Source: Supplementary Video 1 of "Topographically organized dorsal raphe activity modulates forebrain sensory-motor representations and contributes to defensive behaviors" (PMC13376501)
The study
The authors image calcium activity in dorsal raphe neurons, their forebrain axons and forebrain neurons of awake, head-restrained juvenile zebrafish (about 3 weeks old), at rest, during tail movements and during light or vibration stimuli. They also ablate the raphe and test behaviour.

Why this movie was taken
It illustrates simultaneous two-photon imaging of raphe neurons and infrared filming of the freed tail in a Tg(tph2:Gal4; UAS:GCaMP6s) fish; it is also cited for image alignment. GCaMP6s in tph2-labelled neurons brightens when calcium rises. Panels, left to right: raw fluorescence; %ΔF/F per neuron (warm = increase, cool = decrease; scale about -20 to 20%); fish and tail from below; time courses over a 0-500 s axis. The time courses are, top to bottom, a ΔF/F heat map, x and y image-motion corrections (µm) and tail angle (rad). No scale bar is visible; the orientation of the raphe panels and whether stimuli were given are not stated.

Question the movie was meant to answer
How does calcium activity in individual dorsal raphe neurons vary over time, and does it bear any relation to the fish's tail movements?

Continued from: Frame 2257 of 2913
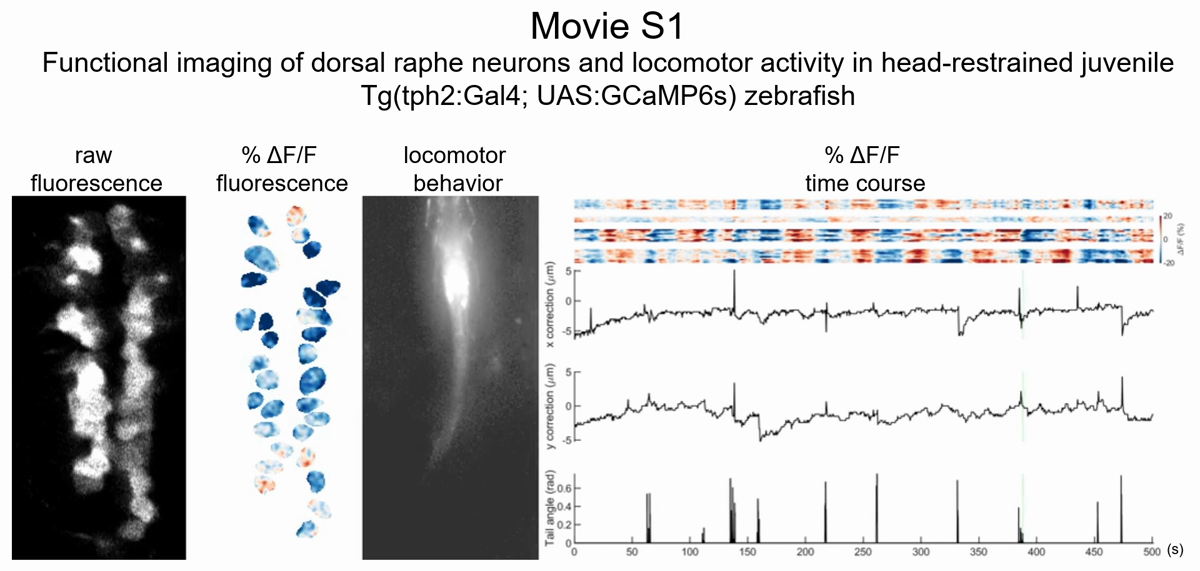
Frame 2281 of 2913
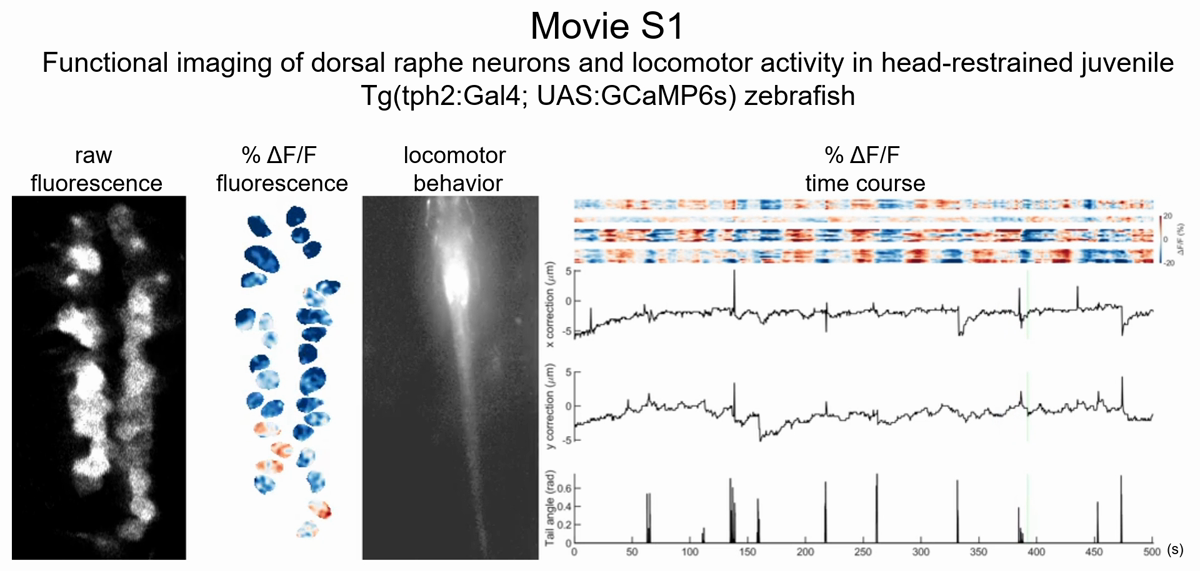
The raphe neurons deepen their low-calcium state over about 4 s after the bout, and the two ends of the columns diverge. At the usually strongly active end, a cell still mildly raised at 388 s passes through baseline and is deeply low by about 391 s, and its neighbours darken too. This progressive fall, with the tail straight again and the raw image fairly steady, fits GCaMP6s clearing after firing drops better than an abrupt tissue jump, so a real decrease looks more likely than at 388 s.

Toward the other end, three neurons in one column rise modestly, and an end cell opposite brightens by 392 s, but nearby cells turn low, so the rise is selective. A similar split followed the bends near 217 and 262 s, suggesting that bouts may inhibit most cells while sparing or exciting a few. Residual axial shift remains possible. A few small mid-column cells are already easing toward baseline, so recovery may not be uniform.

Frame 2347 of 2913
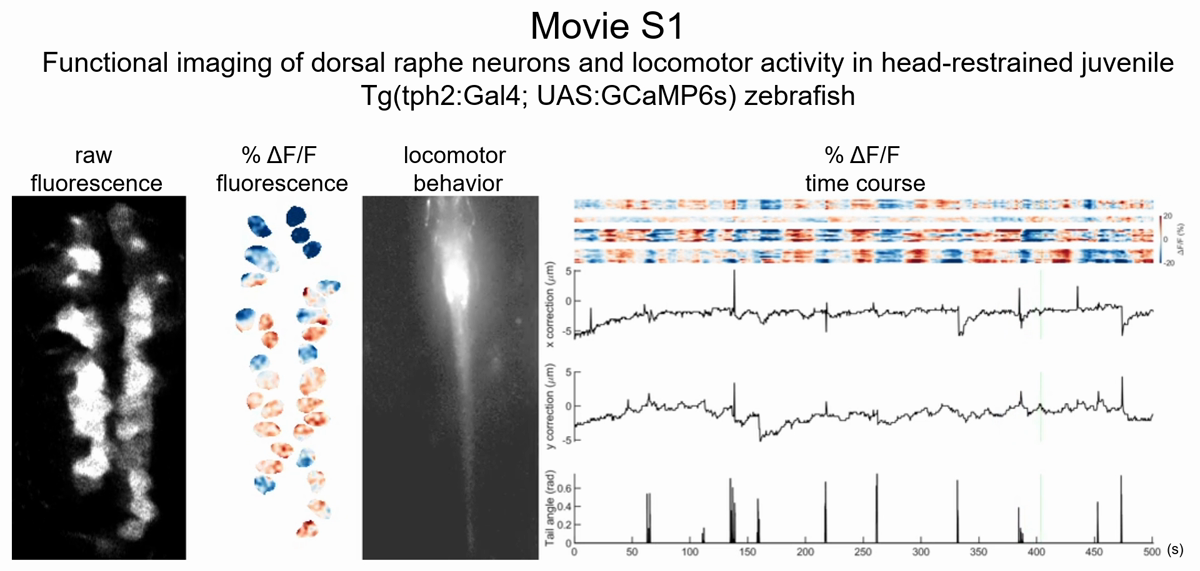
The raphe neurons leave the low state unevenly over about 11 s, with no new swim to trigger the recovery. Deep decreases along the middle of both columns weaken by about 393-395 s, and many of these cells cross baseline by 397 s. By 403 s most are mildly raised, so shared excitation is probably returning or inhibition lifting.

The usually strongly active end lags: several of its neurons stay near the bottom of the scale, although a large neighbour partly recovers. The cluster that had been most active before the bout lies there, so inhibition that outlasts strong activity, such as serotonin acting on 5-HT1A autoreceptors, could hold these cells down. Axial shift in these mostly dim cells is an alternative.

Two adjacent neurons swing from low to strongly raised by about 399 s, then ease. A cell beside them becomes sharply low on one side and raised on the other, so slight displacement may exaggerate their peak, but it cannot easily explain the gradual recovery in both columns.

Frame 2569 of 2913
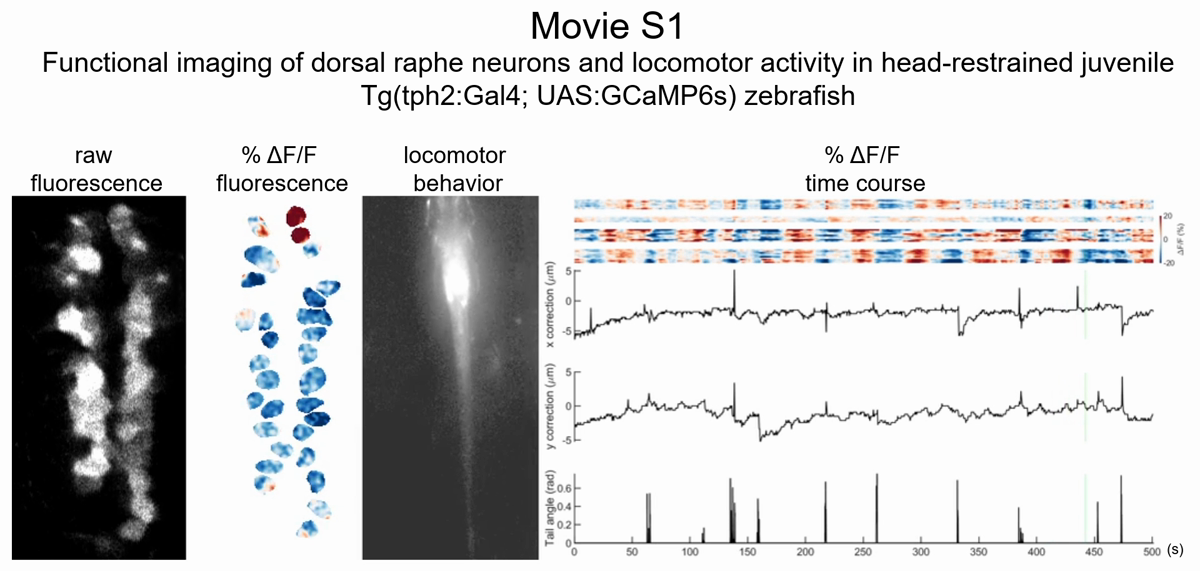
The raphe neurons complete another rise and fall without a swim, but two neighbouring end cells break from the population. Shared activity dips slightly near 407-409 s, builds from about 414 s and peaks near 425 s, when several neurons in both columns reach the top of the scale. It is falling fast by 428 s and is mixed by 435 s. By 441 s almost every neuron is deeply low and one column dims in the raw image. The x-correction spike near 435 s comes after the decline began, so displacement cannot explain its onset. Shared drive has probably been withdrawn, or inhibition has grown, independently of movement.

The two end cells, deeply low at 403 s, climb steadily past baseline and stay near the top of the scale while the others fall; an adjacent cell joins the fall. Separate excitatory input could drive the pair, but they are dim, so slow axial drift remains plausible. Their opposite course makes a simple lag from autoreceptor inhibition, which I suggested earlier, a less complete explanation.

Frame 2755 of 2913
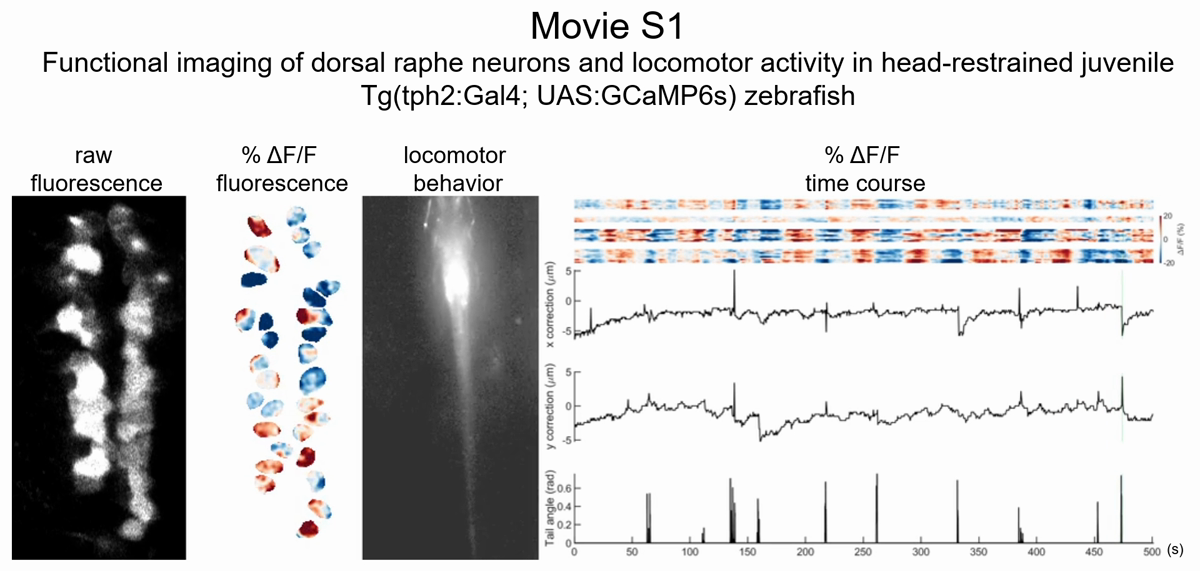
The raphe neurons begin to leave their shared low state before a bout, which is followed by a new drop, and they never regain a population-wide high. Most cells are still low at about 446 s. Calcium then rises part of the way toward baseline by about 451 s, so recovery began several seconds before the brief bout that the tail-angle trace registers near 452-453 s. After it the population falls again until about 456 s. Cells at the usually strongly active end go from near or above baseline to deeply low, while several toward the other end are mildly raised, the same split that followed earlier bouts. It outlasts the small correction jump, so bout-linked inhibition sparing some cells remains plausible.

The end pair that had stayed high was already fading by 446 s, so its fall began without the bout, although slow axial drift could contribute in such dim cells. It was still mildly raised at 451 s, and only after the bout did it become deeply low.

After easing near 462 s, many cells drop again by 468 s with the tail straight. The stronger bout near 473 s therefore meets a mid-column population that is already low. Several cells then turn sharply raised or two-signed as both corrections jump, so displacement probably accounts for much of that contrast.

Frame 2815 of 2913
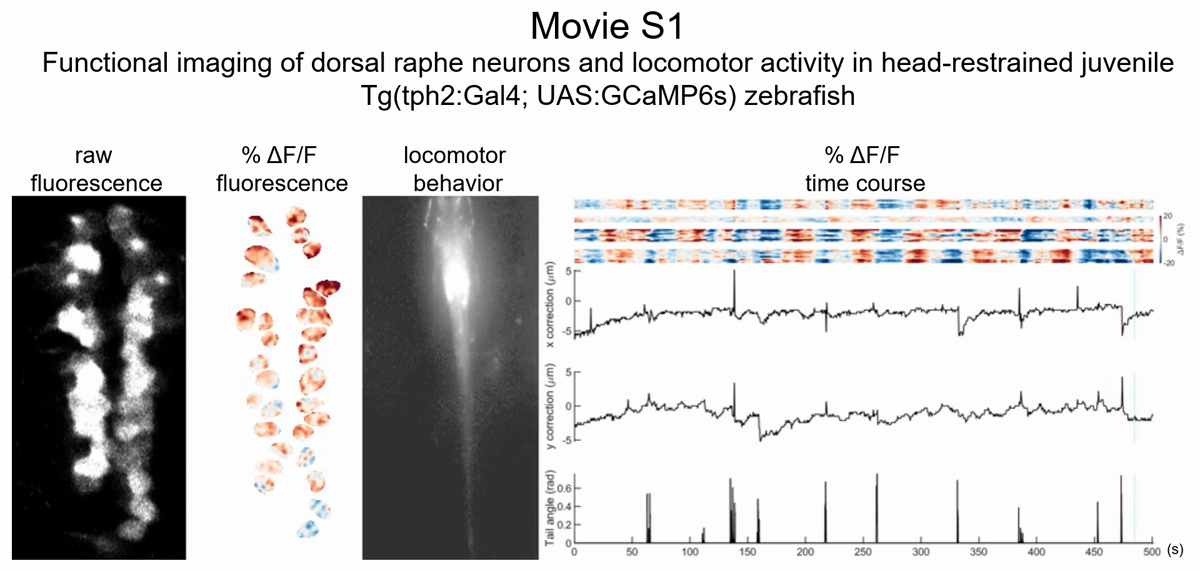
The raphe neurons climb out of the low state and reach a shared high about 11 s after the registered bout, one column leading the other. The film shows the tail bent again near 476 s, with no matching peak in the tail-angle trace; it may be a further bend or the same bout shown late. The two-signed contrasts seen at the bout largely fade by about 477 s, supporting displacement as their cause. Meanwhile, neurons along much of one column cross baseline, and they strengthen through 481 s as that column brightens in the raw image. Opposite them, cells nearer the usually strongly active end stay low until about 481 s, then rise by 484 s. A pair at that end of the leading column first sinks deeply by 478 s and then also rises. A few cells at the far end instead sink slightly below baseline.

Shared excitation is probably returning, with the lag reflecting unequal input or lingering inhibition. The x-correction drifts back over the same seconds, so axial shift may contribute. As after the 332 s bout, swimming did not prolong the low state for most cells, though the end pair dropped after it; whether it helped end the low state is unresolved.

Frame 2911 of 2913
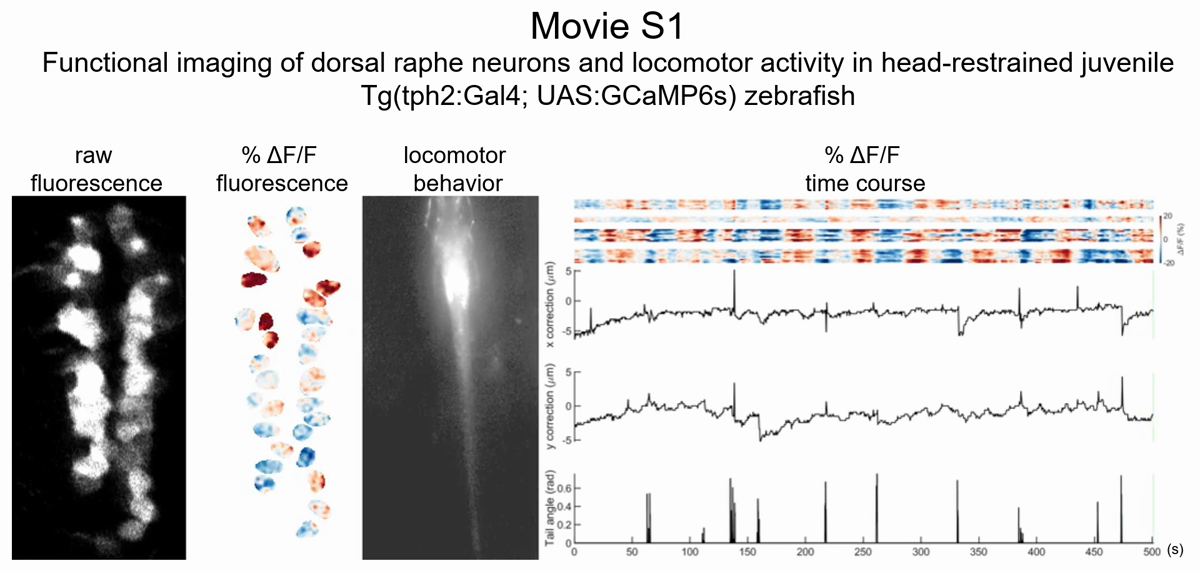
The raphe neurons peak once more, then leave their shared high-calcium state without a registered swim. After a mild dip near 487 s, both columns strengthen by about 490-492 s, while cells at the far end stay low or mixed. The rise eases by 495-498 s, and by about 500 s much of the middle has fallen to or below baseline, with deeper decreases toward the far end. Corrections are steady, so waning shared drive or growing inhibition is more likely than displacement.

A few neurons toward the usually strongly active end resist. An adjacent pair keeps climbing as its neighbours fall, probably through separate input, although slow axial drift remains possible. My suggestion at 316 s that the most strongly driven cells fall first does not hold here.

Across the recording, shared rises and several falls occurred without swimming, so the slow cycle does not need movement. Yet all ten registered bouts were followed within about 3-8 s by lower calcium at the usually strongly active end, by about 13 percentage points of ΔF/F on average, while the far end showed no consistent change. In other work, swim commands recruit GABAergic inhibition onto zebrafish raphe neurons (reviewed in PMC13384494), which could produce this. The slow cycle setting when the fish moves is an alternative.

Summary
Dorsal raphe tph2 neurons supply much of the forebrain's serotonin. Here their GCaMP6s signal, which reports calcium and, indirectly, firing rate, alternated between high and low states over tens of seconds while the fish mostly stayed still. Shared rises peaked near 30, 107, 192, 248, 297, 357, 425 and 490 s. Broad decreases bottomed near 15, 68, 119, 141-162, 216, 271, 333, 391 and 445 s. Both columns usually took part and their averages were closely correlated, suggesting common drive that waxes and wanes, but neurons differed in strength and timing. A recurring core was most active toward one end, while some cells followed separate courses, such as the end pair that stayed high near 441 s and a few far-end neurons that ran weakly opposite to the rest. The tail trace registered about ten brief bouts; the film shows further bends near 11 and 107 s. Every registered bout was followed by lower calcium at the usually strongly active end, yet similar falls near 209 and 441 s came without swimming, and several falls began before a bout. Common input, inhibition and autoreceptor feedback are candidate mechanisms that this movie cannot distinguish.

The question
The movie answers the first half clearly: individual raphe neurons fluctuate slowly, partly in synchrony, with cell-specific departures (compare frames 1, 1717, 2347 and 2911). It answers the second half in part. Swimming is not needed for these changes, because rises by frames 1117 and 1717 and the fall by frame 2911 occurred with the tail still. But bouts and raphe activity are related in time. After all ten registered bouts calcium at the usually strongly active end was lower within 3-8 s, by about 13 percentage points of ΔF/F on average, a drop rarely matched when bout times were shifted along the recording. The middle of the columns fell less consistently, recovering after the 217, 332 and 473 s bouts, and the far end showed no consistent change. The movie does not show whether bouts cause this drop or tend to occur late in the high phase of a slow cycle. With one fish, dim cells, image shifts at several bouts and no stated stimulus timing, the relation is provisional.

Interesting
1. The population cycles roughly every 50-60 s, irregularly; most successive lows are 43-62 s apart. This could reflect fluctuating arousal or feedback within the raphe. I am confident of the slow cycling, but not of a fixed period or cause. Spectral analysis across fish, arousal measures such as heart rate, and 5-HT1A blockade would test it.

2. The two ends often diverge, especially after bouts (frames 1351 and 2281), suggesting subgroups with different inputs. Three far-end neurons in one column tend to rise as the other end falls. Confidence is moderate, because some cells are dim and axial shift is uncorrected. Volumetric imaging with a calcium-insensitive reference, followed by tracing each subgroup's projections, would test it.

3. Calcium at the usually strongly active end drops after bouts. Bouts did not require a low starting state: those near 62, 111 and 384 s began soon after raised activity, and the filmed bend near 107 s came at a shared peak. In other work on zebrafish, swim commands recruit GABAergic inhibition onto raphe neurons, transiently reducing their activity (reviewed in PMC13384494), which fits; the slower course here could include GCaMP6s decay. Confidence is moderate in the time relation and low in the cause, since small focus shifts after movement would also dim these cells. Bout-triggered averages across many fish with a calcium-insensitive reference, then silencing of local GABAergic neurons, would separate inhibition, cycle phase and artefact.

